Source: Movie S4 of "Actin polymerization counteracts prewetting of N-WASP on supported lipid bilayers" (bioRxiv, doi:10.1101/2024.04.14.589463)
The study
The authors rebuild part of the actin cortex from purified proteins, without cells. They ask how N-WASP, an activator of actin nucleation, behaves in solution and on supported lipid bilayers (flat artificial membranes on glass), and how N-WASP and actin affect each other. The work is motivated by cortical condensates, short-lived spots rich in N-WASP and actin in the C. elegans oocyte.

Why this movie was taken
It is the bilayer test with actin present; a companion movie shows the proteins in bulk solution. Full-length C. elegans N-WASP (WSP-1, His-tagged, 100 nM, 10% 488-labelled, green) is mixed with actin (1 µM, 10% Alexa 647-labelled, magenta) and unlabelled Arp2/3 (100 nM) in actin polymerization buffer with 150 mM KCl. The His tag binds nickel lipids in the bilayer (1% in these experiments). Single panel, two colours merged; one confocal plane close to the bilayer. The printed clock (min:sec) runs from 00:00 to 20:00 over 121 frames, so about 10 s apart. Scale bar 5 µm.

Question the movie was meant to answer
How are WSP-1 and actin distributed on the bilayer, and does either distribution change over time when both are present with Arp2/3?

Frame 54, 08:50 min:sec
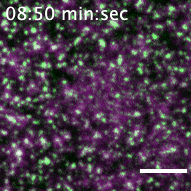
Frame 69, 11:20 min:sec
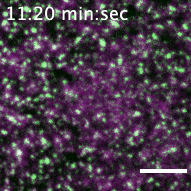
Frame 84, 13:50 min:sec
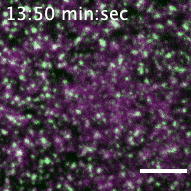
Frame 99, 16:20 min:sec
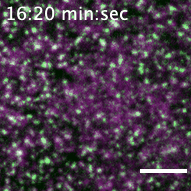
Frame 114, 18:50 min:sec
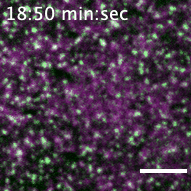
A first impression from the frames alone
Small voids lack both WSP-1 and actin and stay dark while signal between patches rises elsewhere. Seen: the gap noted as actin-free also looks nearly empty of WSP-1. It becomes a sharply bounded wedge between about 07:20 and 09:00 and persists to 20:00, with WSP-1 puncta along its border. A second double-negative spot is visible lower down. Inference: if WSP-1 lost from patches were mainly going into solution in the imaged plane, haze should fill the voids too. Voids that stay dark would favour WSP-1 moving onto the surrounding bilayer, and would suggest that the voids lack accessible nickel lipid or membrane. They could also serve as an internal background reference for telling release from bleaching. The apparent sharpening may only be contrast against a rising surround.

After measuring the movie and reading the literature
Dark gaps are ordinary spaces blackened by display
Two small dark spots in this movie are real low points of the actin network in ordinary gaps between N-WASP spots, but the displayed N-WASP signal rises in both (2 of 2) about as much as in similar gaps, and brightness appears rescaled frame by frame, so the spots are no evidence of missing membrane and no safe background reference.

The claim is that two small spots lack both WSP-1 and actin, stay dark while WSP-1 between patches rises, and may lack usable membrane. The tests that would settle the membrane question (labelled lipid, FRAP, raw channels, a crosstalk control) cannot be run on this file.

The spots exist. They hold position and become the lowest-ranked actin areas. The timing is wrong: actin signal falls from 66 to 12 by frame 25 and 7-8 by frames 41-45, and the border profile hardly changes across 07:20-09:00. The spots were free of WSP-1 puncta at frame 1, before actin assembled. Gaps of this size are ordinary in this field, under random placement, and in 2 of 2 actin-free bilayer movies.

Nor do they stay dark in displayed WSP-1. In 2 of 2 spots green doubles, rising 10.1 and 10.4, against a median of 11.6-11.7 in same-shaped placements equally dark early and 10.5 in non-overlapping discs. Against my reading, the spots remain the darkest in absolute green, below all of those discs late; but they were chosen for darkness and were also the darkest early.

Why so black? Magenta has essentially one histogram throughout, so the least actin-rich pixels are drawn near zero whatever they hold. Movie S7 prints unmerged panels beside its merge: in 17 of 17 double-low regions actin rises in the unmerged panel while the merge darkens. In such a merge black means low rank, not absence. That Movie S4 was processed likewise is inferred from its histograms; the Methods do not say.

One weak trend survives: in early-dark gaps away from puncta, green rises more where late actin is denser, from 11 to 18 grey levels. This could be WSP-1 on actin or nearby membrane, but green also climbs together with red in the first actin burst, so crosstalk is open. A noise test meant to separate light from display offset failed its control, because the GIF palette crushes noise in the spots. Whether the green rise is protein is therefore untested, and the spots are no safe background reference.

Holes are a known bilayer defect (PMC9361016) and are not excluded, but nothing here requires them; labelled bilayers in other fields look uniform. Fig. S15a appears by eye to print this movie, spots visible and uncommented, under a legend naming Movie S7 and other concentrations. For these two spots in this one movie, the best reading is ordinary gaps exaggerated by display.

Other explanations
1. Bilayer holes or patches lacking nickel lipid, about 8%. The decisive tests (labelled lipid, FRAP across the edge, a pre-protein image) cannot be run on this file.
For: dark in green from the start, immobile, lowest late green. Small holes are a known defect (PMC9361016). Without nickel lipid WSP-1 does not bind (Fig. S3a), so such a patch would look dark.
Against: displayed green rises like matched gaps; gap size is unexceptional; further double-dark regions form a continuum; dye-labelled bilayers in other fields, without actin, look uniform and recover (Fig. S9).

2. WSP-1 leaving patches moves onto surrounding bilayer or actin but not into the spots, about 12%.
For: green rise is graded with late red.
Against: in the lowest bins the excess over the spots is small. In the early actin patch green climbs together with red (in-minus-out difference 12.0 to 21.6 between frames 2 and 6), so crosstalk and immediate recruitment cannot be separated; the needed single-dye control is absent.

3. Part of the green rise is a processing pedestal, not protein; about even odds, and it can coexist with the main explanation. Mid-range pixels show the noise-against-mean intercept moving from about -3 to +8, and the field mean stays 57 to 52 while patches fall 210 to 133. If so, the spots may have gained no protein, and matched gaps with little actin would have gained none either.

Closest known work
Nearest: PMC9361016 (opened by keyword), nephrin/N-WASP clusters and actin on Ni-NTA bilayers. It names small holes as a common bilayer defect (Fig. 1E) and says to discard such bilayers. Same: dark spots on His-tag bilayers. Differs: label and FRAP establish the defect there; nothing does here.

PMC11648614 (opened by keyword): published version of the same study, same movie caption; passages found do not discuss voids. It reports exchange between condensed, adsorbed and bulk phases.

PMC7871415 (opened by keyword): frame-wise histogram matching and simple-ratio bleach correction, and how background changes the result. Not stated as used here.

PMC6624021 (search opening only, not opened): N-WASP/WASP basic regions promote association of condensates with actin.

Left as new: nothing established. The only unexplained remainder is the weak grading of green with local actin.

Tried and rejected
- Shot-noise test for a fixed pedestal inside the spots: variance stayed about 30-35 while the mean doubled, which first looked like proof that no light was added. Rejected after a control: GIF frames have separate palettes of at most 256 colours (4-8 colours shared between compared frames), and a simulated true variance of 106 is quantised to 33. The test cannot decide there.
- Unusual gap size: rejected.
- Drift: under 1 px.
- Sudden sharpening at 07:20-09:00: rejected by edge profiles.
- Link of green rise with late red: rho 0.09 over all early-dark pixels, 0.31 away from puncta; reported as weak.
- First matched comparison used overlapping placements; repeated with non-overlapping discs. The rise result held; the low absolute late level was confirmed and is listed against my reading.
- Not testable here: labelled lipid, raw intensities, crosstalk.

